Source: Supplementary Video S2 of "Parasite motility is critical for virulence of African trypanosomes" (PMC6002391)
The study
The authors replace both copies of the gene for LC1, a subunit of the outer arm dynein motors of the flagellum, with an HA-tagged version carrying two point mutations (K203A/R210A; the double knock-in, DKI). They compare these parasites with wild type in culture and in infected mice.

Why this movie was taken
It is part of a set comparing wild-type and mutant parasites in whole blood, where crowded red blood cells make unlabelled trypanosomes hard to follow. Bloodstream-form DKI parasites express mCherry (shown in white on black); red blood cells are unlabelled. Blood was taken by cardiac puncture from infected BALB/c mice 2-3 days after injection, heparinized, kept at 37 °C for 5 min, placed in a pre-warmed chamber and filmed within 15 min. Single panel, fluorescence video microscopy, 20x objective, recorded at 30 frames per second according to the methods. No clock or scale bar is visible in the first and last frames. The caption gives only the video number; the genotype is taken from the text.

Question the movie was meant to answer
How do individual LC1 mutant parasites behave in whole blood, in cell shape and in position, over several seconds?

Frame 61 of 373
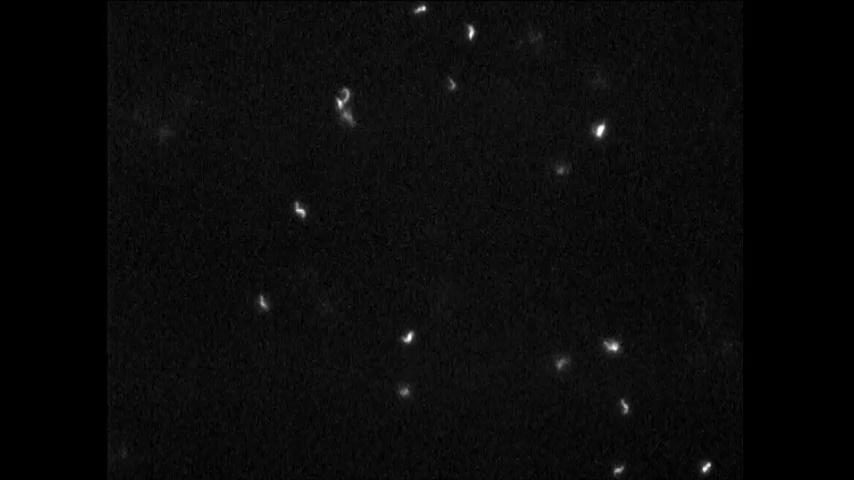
Each bright body is a bloodstream-form *T. brucei* filled with mCherry, and the dark space between parasites is packed with unlabelled red blood cells. A trypanosome's single flagellum is attached along most of its cell body, so when dynein motors slide the axoneme's microtubule doublets, the whole cell bends with the flagellum. In wild-type cells, waves running mainly from flagellar tip to base drive the parasite forward, tip first, while reversed waves help it reorient. LC1 belongs to the outer arm dyneins; in *Chlamydomonas* it binds a dynein heavy chain and helps regulate motor output. In earlier work on cultured insect-stage trypanosomes, the same point mutations left flagella beating but abolished propulsive motility. The movie therefore probes two separable outputs in host blood: bending of the cell and travel through the crowd.

Here the mutants lie scattered and mostly separate. Several in-focus cells are curved or kinked, a shape consistent with a bent axoneme, though one frame cannot show beating. One larger figure, a ring joined to a second, blurrier part, may be a dividing cell that has not separated or two overlapping parasites. Faint, hazy cells probably lie above or below focus, so later changes in brightness could reflect depth.

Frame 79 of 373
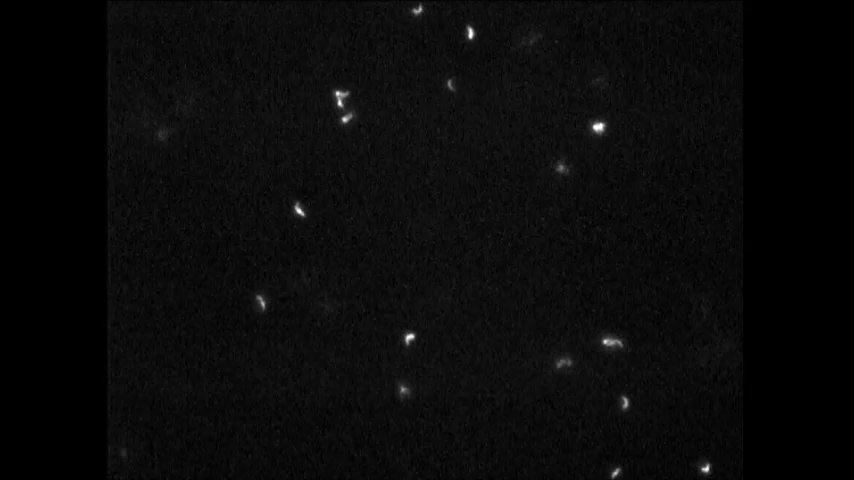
The mutants' flagella are actively bending their cell bodies, but over this interval, about 0.6 s at the stated recording rate, no trackable parasite moves as far as its own length. Several cells reshape within a tenth of a second or so: one straightens from a V into an elongated form, another goes from kinked to crescent-shaped, and a small curved cell ends up bowed the opposite way. Neighbours change independently, which fits dynein-driven bending better than flow or jostling by red cells, though rolling could also alter a cell's outline. The K203A/R210A axoneme therefore probably still slides its doublets and forms bends. Whether these organise into propulsive tip-to-base waves cannot be read here, and 0.6 s is too short to show lost propulsion.

The larger figure turns out to hold three bodies: its ring parts for about 0.3 s into a curved body and a short rod, which then touch again as a hook, while the lower part sharpens across a dark gap. Separate shapes favour three parasites, but an unfinished division with a thin or out-of-focus link remains possible.

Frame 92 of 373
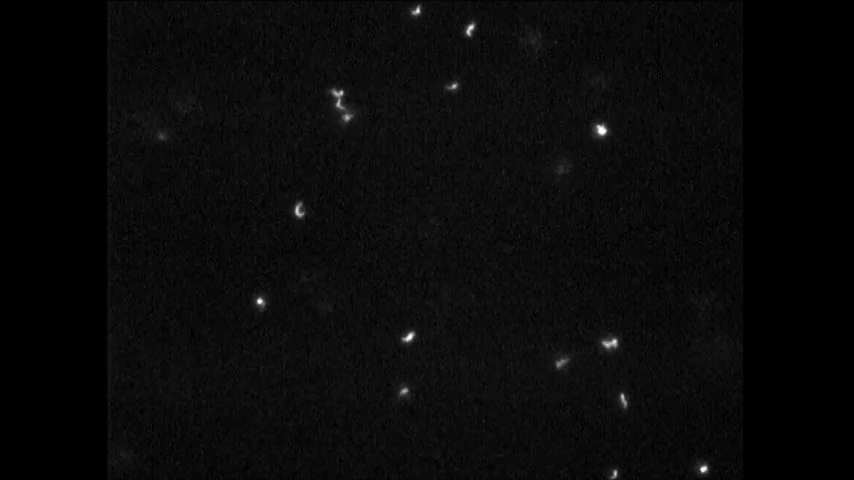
The mutants go on bending in place: over another 0.4 s or so, cells refold while their centres shift by less than a body length. One elongated cell curls into an open C, a crescent-shaped neighbour straightens, and a longer cell passes through a zigzag and an arch before shortening. That zigzag shows that one cell body can carry more than one bend, so the mutant axoneme probably bends locally along its length, but the sequence does not reveal which way the bends travel.

Another slender cell shortens progressively to a bright spot. It has probably tipped end-on or folded up, since a compact outline alone cannot separate reorientation from bending. One hazy parasite fades, perhaps moving deeper, so motion through the depth of the blood remains unmeasured.

In the larger figure, the upper two bodies meet in a Y-like and then a zigzag outline, and the middle one reaches toward the lower, so my lean toward separate parasites is weakened; a dividing cell is again plausible. About 1 s in total still cannot establish lost propulsion, especially without wild type beside it.

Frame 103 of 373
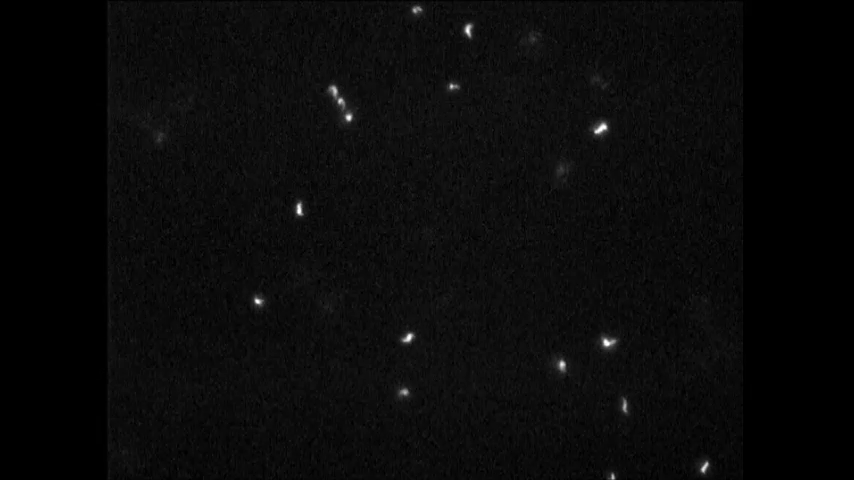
The mutants' flagella keep producing bends that form and relax, without carrying the cells away: over about 0.37 s, trackable parasites stay within roughly one body length. The slender cell near the lower right curls one end into a hook over about 0.15 s, opens almost straight within the next 0.07 s, and ends barely displaced. A C-shaped cell passes through a sinuous form before straightening. Such recovery suggests active dynein sliding and axonemal elasticity working together, though rotation may contribute and fast beats could be undersampled. Wave direction remains unreadable.

Activity also differs between cells: one short parasite barely changes shape while nearby cells kink and unfold. Two compact bright cells lengthen again, so a spot-like outline can be a transient fold or tilt.

The large zigzag opens into a nearly straight, beaded chain whose parts stay aligned. This modestly favours connected cells in late division over a chance overlap, but a physical link is not resolved.

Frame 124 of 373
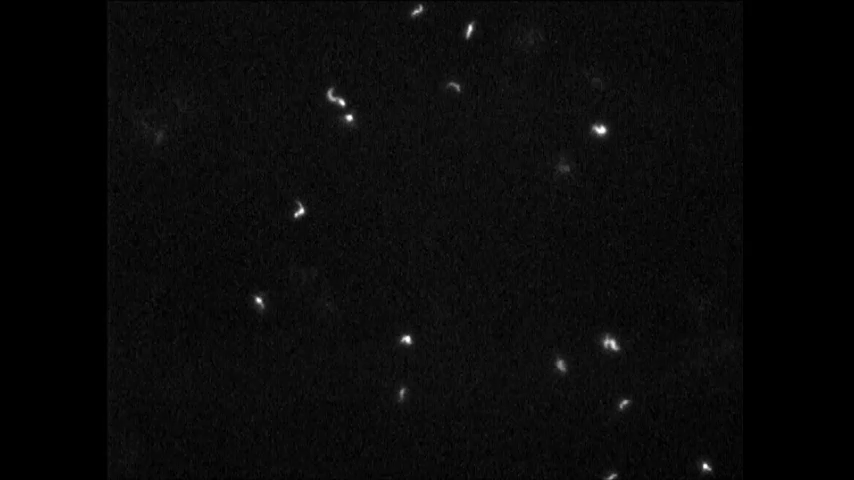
The mutant axonemes keep reversing and multiplying their bends without producing net travel: over these 0.7 s, trackable parasites stay within a fraction of a body length. One compact cell below centre holds a U for about 0.2 s, then flattens and arches the opposite way within about 0.07 s. Alternating dynein activity on opposite sides of the axoneme would produce that, although rolling could mimic it. A neighbour to its right goes from a V to a nearly straight body, then to an arch and a tightly folded zigzag, so several bends again share one cell. These bends probably fail to propagate as a sustained, thrust-producing wave, but their direction cannot be read. The repeated lack of progress strengthens the case for weak propulsion; red-cell crowding could contribute.

In the larger figure, the upper two bodies line up end to end in one sinuous outline that curls, while the lower spot stays fixed across a gap. This weakens my preference for joined cells, though late division remains possible.

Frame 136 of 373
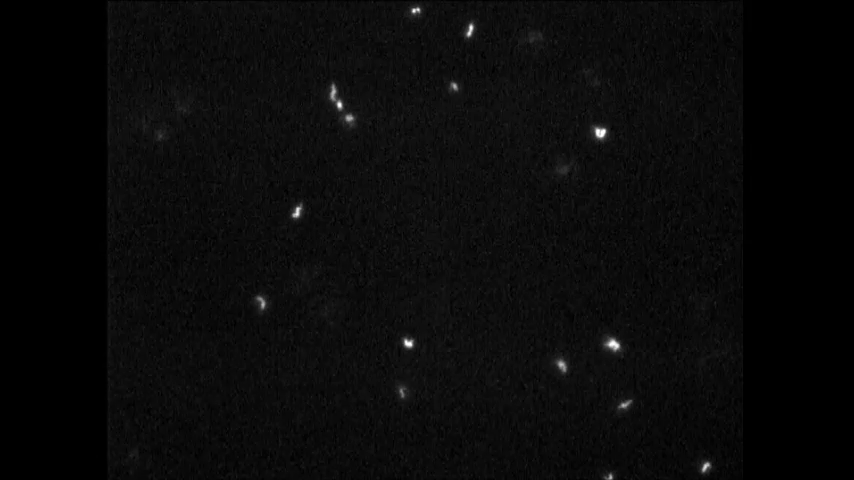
The mutant flagella now show a bend that returns. The compact cell below centre, which had gone from U to arch, holds the arch for about 0.2 s, then straightens and curves back into a U over the next 0.2 s. Its orderly intermediates suggest that dynein activity switches sides of the axoneme and back, although rolling could contribute and faster beats could be missed. The cell barely shifts, as expected if such back-and-forth bending generates little net thrust at this scale, where viscosity dominates.

Other cells differ: the bright upper-right parasite stays mostly U-shaped, changing mainly in depth of curvature, while the zigzag cell opens into an arch and folds into a compact form. Bending is therefore not synchronized between cells, and trackable parasites again stay within a body length over 0.4 s.

The larger figure uncurls into an aligned chain for a second time. Repeated realignment keeps late division plausible, but neighbouring cells remain possible.

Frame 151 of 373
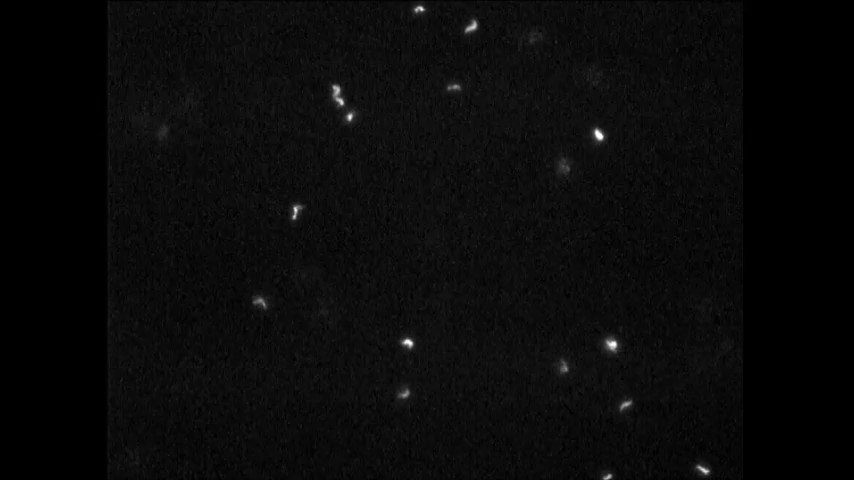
The mutant axonemes go on cycling through opposite bends without moving the cells, again by less than a body length over about 0.5 s. The compact cell below centre holds its U for roughly 0.35 s, then flips back into an arch within about 0.1 s, repeating the earlier reversal. One arm drops before the other, so the bend probably shifts along the body instead of inverting everywhere at once. Which end is the flagellar tip is not visible, so wave direction stays unknown. From the start of one arch to the start of the next takes about 0.9 s, most of it spent holding a shape, though the recording rate could hide a faster beat.

The slender cell near the lower right corner shortens to a spot, then lengthens along a different axis, so a mutant can reorient without travelling, by refolding or tipping end-on. The upper-right parasite, previously a persistent U, closes into a compact rod, so its shape was not fixed.

The larger figure's upper part becomes sinuous while its lower spot again sits across a gap, leaving late division unresolved.

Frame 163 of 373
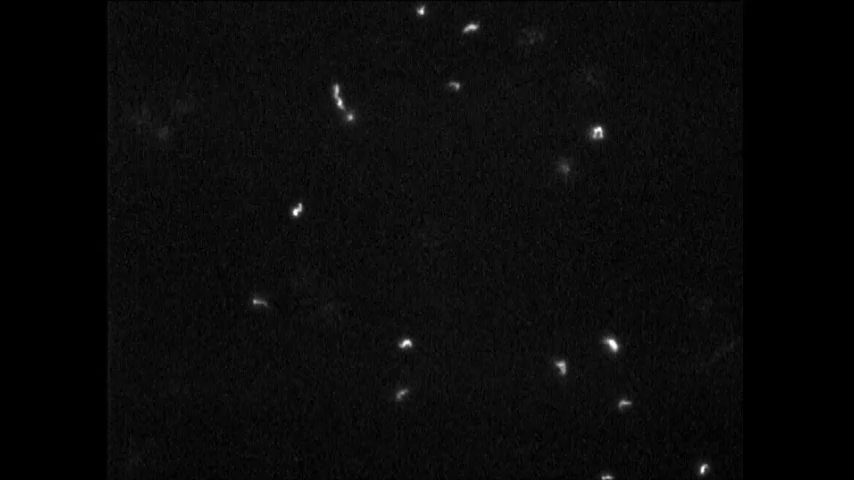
The mutant axonemes keep folding and unfolding the cells, and at least one now reverses faster. The compact cell below centre keeps its arch for about 0.13 s, flattens to a shallow U within the next 0.1 s, and is arched again less than 0.1 s later. Successive arches thus begin about 0.37 s apart, against 0.9 s before, so the rhythm is irregular or partly missed. Quick reversals separated by pauses would fit dynein activity switching abruptly between sides of the axoneme. Rolling is a serious alternative: swimming wild-type cells turn about their axis near 2.8 times a second, roughly 0.36 s per turn, and beat at about 18 Hz, too fast for this recording to resolve [PMC3499580].

The upper-right parasite opens from a rod into two arms joined by a bend, so its closure was temporary. The bright cell nearer the lower right unfolds from a compact form into a kinked, elongated one, then shortens again. Trackable cells still shift by less than a body length over 0.4 s, so vigorous reshaping remains uncoupled from net travel.

The larger figure straightens into an aligned chain for a third time, its gap closing, which again modestly favours late division.

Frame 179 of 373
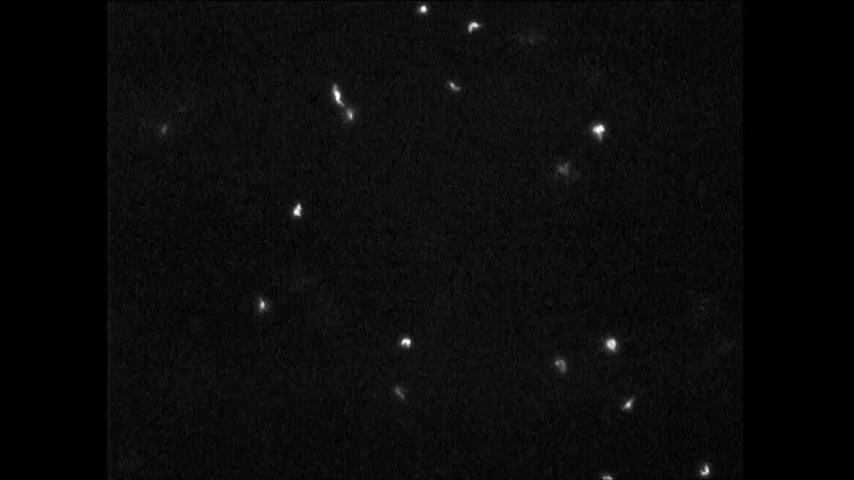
The mutant axonemes still complete bend reversals, and this time the return is quicker than the outward swing. The compact cell below centre leaves its arch through an S-like shape, flattens, reaches a tilted U after about 0.37 s, then arches again within 0.17 s. The S shape suggests one part of the body reverses before the other, so the bend is probably staggered along the axoneme, though its direction is unreadable. Successive arches now begin about 0.6 s apart, against about 0.37 s before, with a brief arch-like flicker in between, which supports an irregular rhythm, though the recording rate could hide beats.

The cell at left swings steadily from roughly crosswise to upright while its centre hardly moves, so these mutants can turn on the spot, by bending or rolling. Again no trackable cell travels a body length.

In the larger figure, the lower spot lengthens into a short rod and shortens again, so it probably bends too. Two late-division daughters or two neighbours could both do this.

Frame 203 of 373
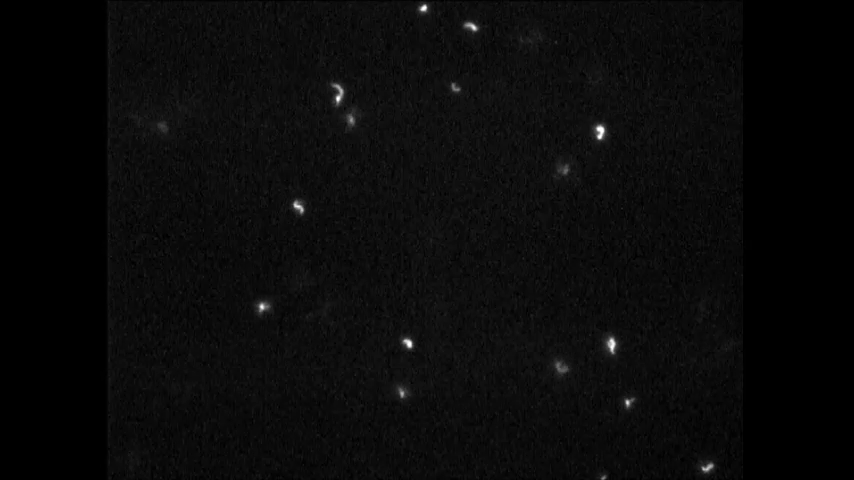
The mutant axonemes keep generating more than one bend at a time, yet the cells stay put: over about 0.8 s, the longest interval so far, trackable parasites shift by less than a body length. The bright cell left of centre goes from a rod to an arch, then a zigzag, folds up, opens into a C and ends as an S running the other way. Opposed bends within one body imply that dynein sliding differs along the flagellum at any instant, but rolling could also flip the outline, and wave direction remains hidden. In other work, wild-type cells in mouse blood nearly all swam persistently, at about 30 µm per second, or a body length or more [PMC3499580], so this interval is only suggestive.

In the larger figure, the upper two bodies overlap into a Y-like outline and then a hook, line up within 0.13 s, then curl again, while the lower part holds its own V. The lower part therefore probably has its own flagellum, as either a late-division daughter or a separate neighbour would.

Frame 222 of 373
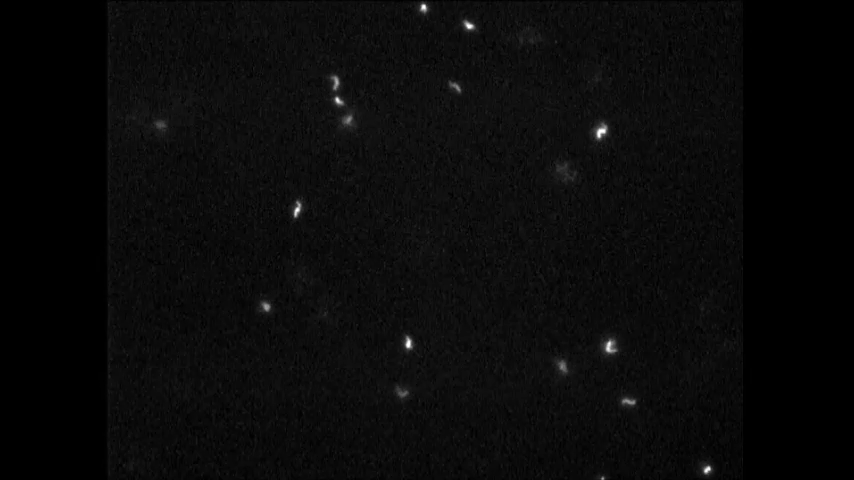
The mutant axonemes still bend and unbend the cells with little net travel: over about 0.63 s, trackable parasites stay within a body length. The dim cell in the upper middle goes from a U, through a compact form and a nearly flat one, to an arch within about 0.33 s, then ends with a slight S. This fits dynein activity switching sides of the axoneme, with tilting as an alternative. The bright cell left of centre folds up for roughly 0.3 s, then reopens along a different axis, so it reorients without advancing.

In the larger figure, the hooked outline resolves again into an upper and a middle body, and a gap stays open between them for the last 0.4 s or so. It widens as the upper one edges away, until their centres lie about a body length apart. The parts stay aligned, then kink separately at the end. Late-division daughters pulling apart, or a neighbour drifting off, would both look like this.

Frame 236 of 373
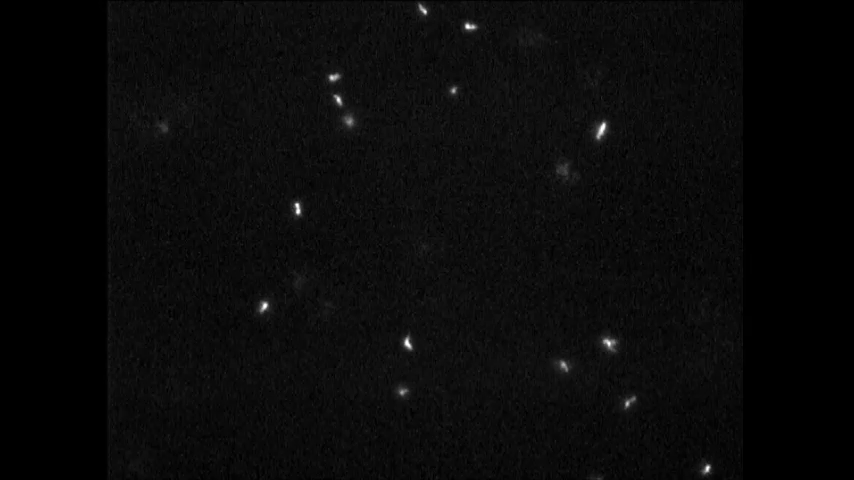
The mutant axonemes keep bending the cells without carrying most of them away: over about 0.47 s, trackable parasites stay within a body length. The bright upper-right parasite opens from a hook into a nearly straight body within 0.17 s, bends again, and is straight once more about 0.3 s later. This repeat fits cyclic dynein-driven sliding, though it shows no wave direction. The slender lower-right cell turns from an arch to a U in about 0.17 s, then straightens on a tilted axis. The dim upper-middle cell shortens to a spot and stays so for 0.3 s, probably tipped end-on or folded.

The C-shaped cell at lower right opens, then acquires a branched outline. A self-crossing fold, a dividing cell or two overlapping parasites could produce this.

In the larger figure, the upper body reverses its curve and folds crosswise, while the middle one lies crosswise, curves and turns upright on its own schedule. Their gap keeps widening, so that their centres now lie about 1.4 body lengths apart. Separate neighbours or late-division daughters remain possible.

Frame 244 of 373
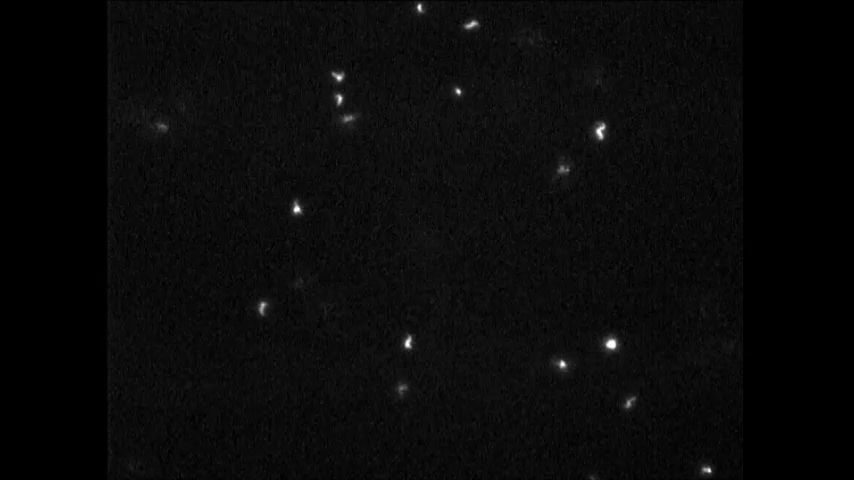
The mutant axoneme here shows bends that seem to travel. The upper-right parasite is straight, then within about 0.1 s hooks at its lower end. The bulge above that hook shifts from mid-body toward the lower end, an opposite bend takes its place at mid-body, and a third forms near the upper end, leaving a zigzag by about 0.27 s. Sequential dynein activation along the flagellum would do this, so at least some bends probably propagate, here from the upper end toward the lower. This tempers my earlier guess that they fail to do so. Rolling is an alternative, fast beats could be undersampled enough to reverse the apparent direction, and since the flagellar tip is not identifiable, tip-to-base and reversed waves cannot be distinguished. The cell stays put, as do other trackable parasites.

The branched cell collapses within about 0.15 s into a bright, round spot that persists, probably because its mCherry-filled body has folded or tipped end-on. This modestly favours one folded cell over two overlapping ones.

In the larger figure, all three parts reshape separately across persistent gaps, which leans toward neighbours, though late-division daughters remain possible.

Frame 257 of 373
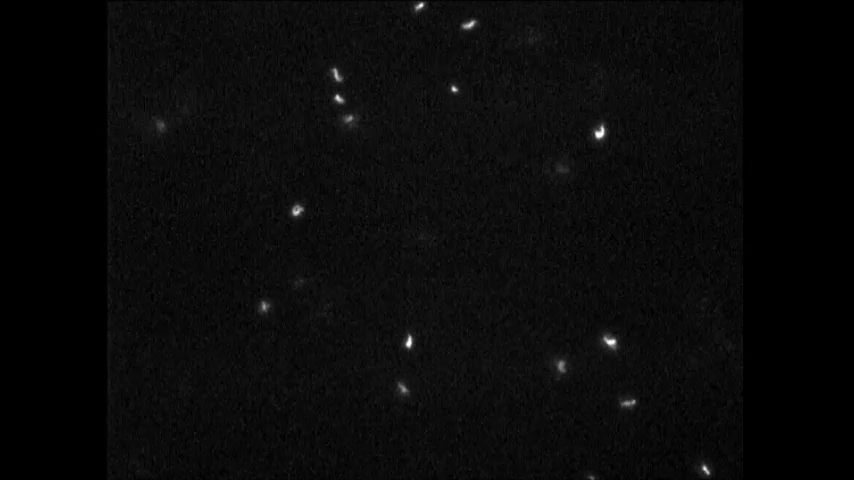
The mutant axonemes keep relocating bends within cells that go nowhere: over about 0.43 s, trackable parasites stay within a body length. The upper-right parasite loses its zigzag as the bend near its upper end shifts to mid-body by about 0.13 s. The cell then opens into a bracket, hooked at both ends at once for about 0.1 s, before the upper end straightens and the lower end curls into a J. Curvature thus passes from upper to lower end again, the same apparent direction as in the last interval, but the bracket means that a separate bend forming at the lower end would look much the same. Rolling also remains possible.

The round spot opens into an elongated, kinked body within about 0.2 s, so its compaction was a temporary fold or tilt. The bright cell left of centre goes from compact to L-shaped to a nearly closed ring, showing that the attached flagellum can probably curl the whole body strongly.

In the larger figure, the upper body straightens and the gaps persist, leaving neighbours favoured.

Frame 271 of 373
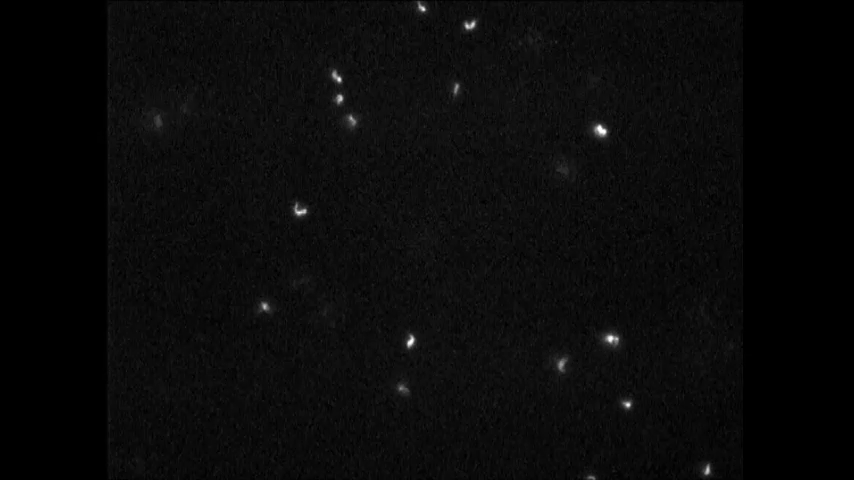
The mutant axonemes still reverse bends without moving the cells: over about 0.47 s, trackable parasites stay within a body length. The compact cell below centre forms a C, holds it briefly, then passes through an S into the opposite curve within about 0.17 s. The S again indicates that one part of the body reverses before another, consistent with staggered dynein activity, although rolling could contribute. The bright lower-right parasite straightens, hooks at its upper end, then shortens into a compact, two-lobed form, so a straight phase leads into new folding without an advance.

Pauses differ between cells. The upper-right parasite closes from its J and stays compact for about 0.3 s, folded or tipped end-on, while the ring left of centre opens within 0.07 s and curves into a U. The dim upper-middle cell lengthens from its spot, so that compaction was also reversible.

The larger figure's parts reshape separately across persistent gaps, still favouring neighbours.

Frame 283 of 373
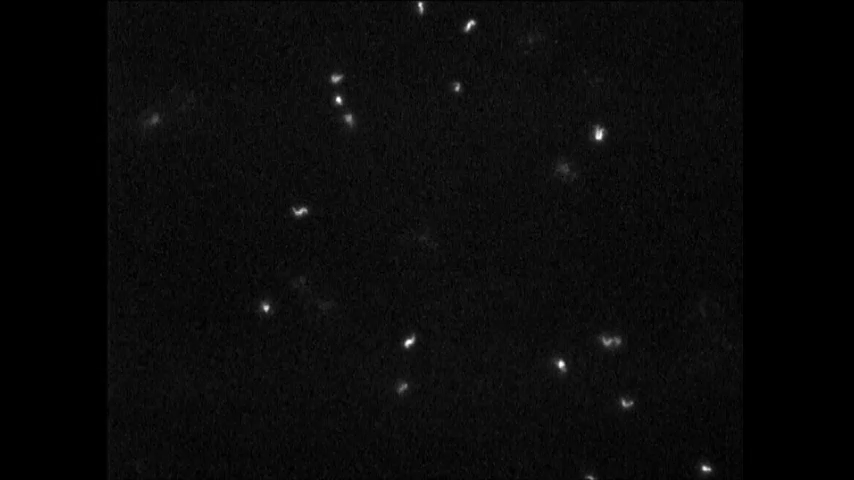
The mutant axonemes now bend sharply enough to fold whole cells, then release them, and trackable parasites again stay within a body length over 0.4 s. The upper-right parasite unfolds from its compact form into a shallow zigzag within about 0.13 s, becomes a V, then closes into an upright hairpin with its two arms side by side. So much curvature with so little displacement suggests that what fails is the organisation of bends into thrust, rather than dynein's ability to make them, although crowding red cells may also hold the cell back.

The two-lobed lower-right parasite opens over about 0.27 s into a W-like outline, so its compaction was reversible and several bends again share one body. Left of centre, a U folds up for 0.2 s or so and reopens as a zigzag. The compact cell below centre swaps its curvature within about 0.13 s, then becomes S-shaped, though rolling could contribute. Wave direction remains unreadable.

In the larger figure, the three parts reshape separately and their gaps persist, still favouring neighbours.

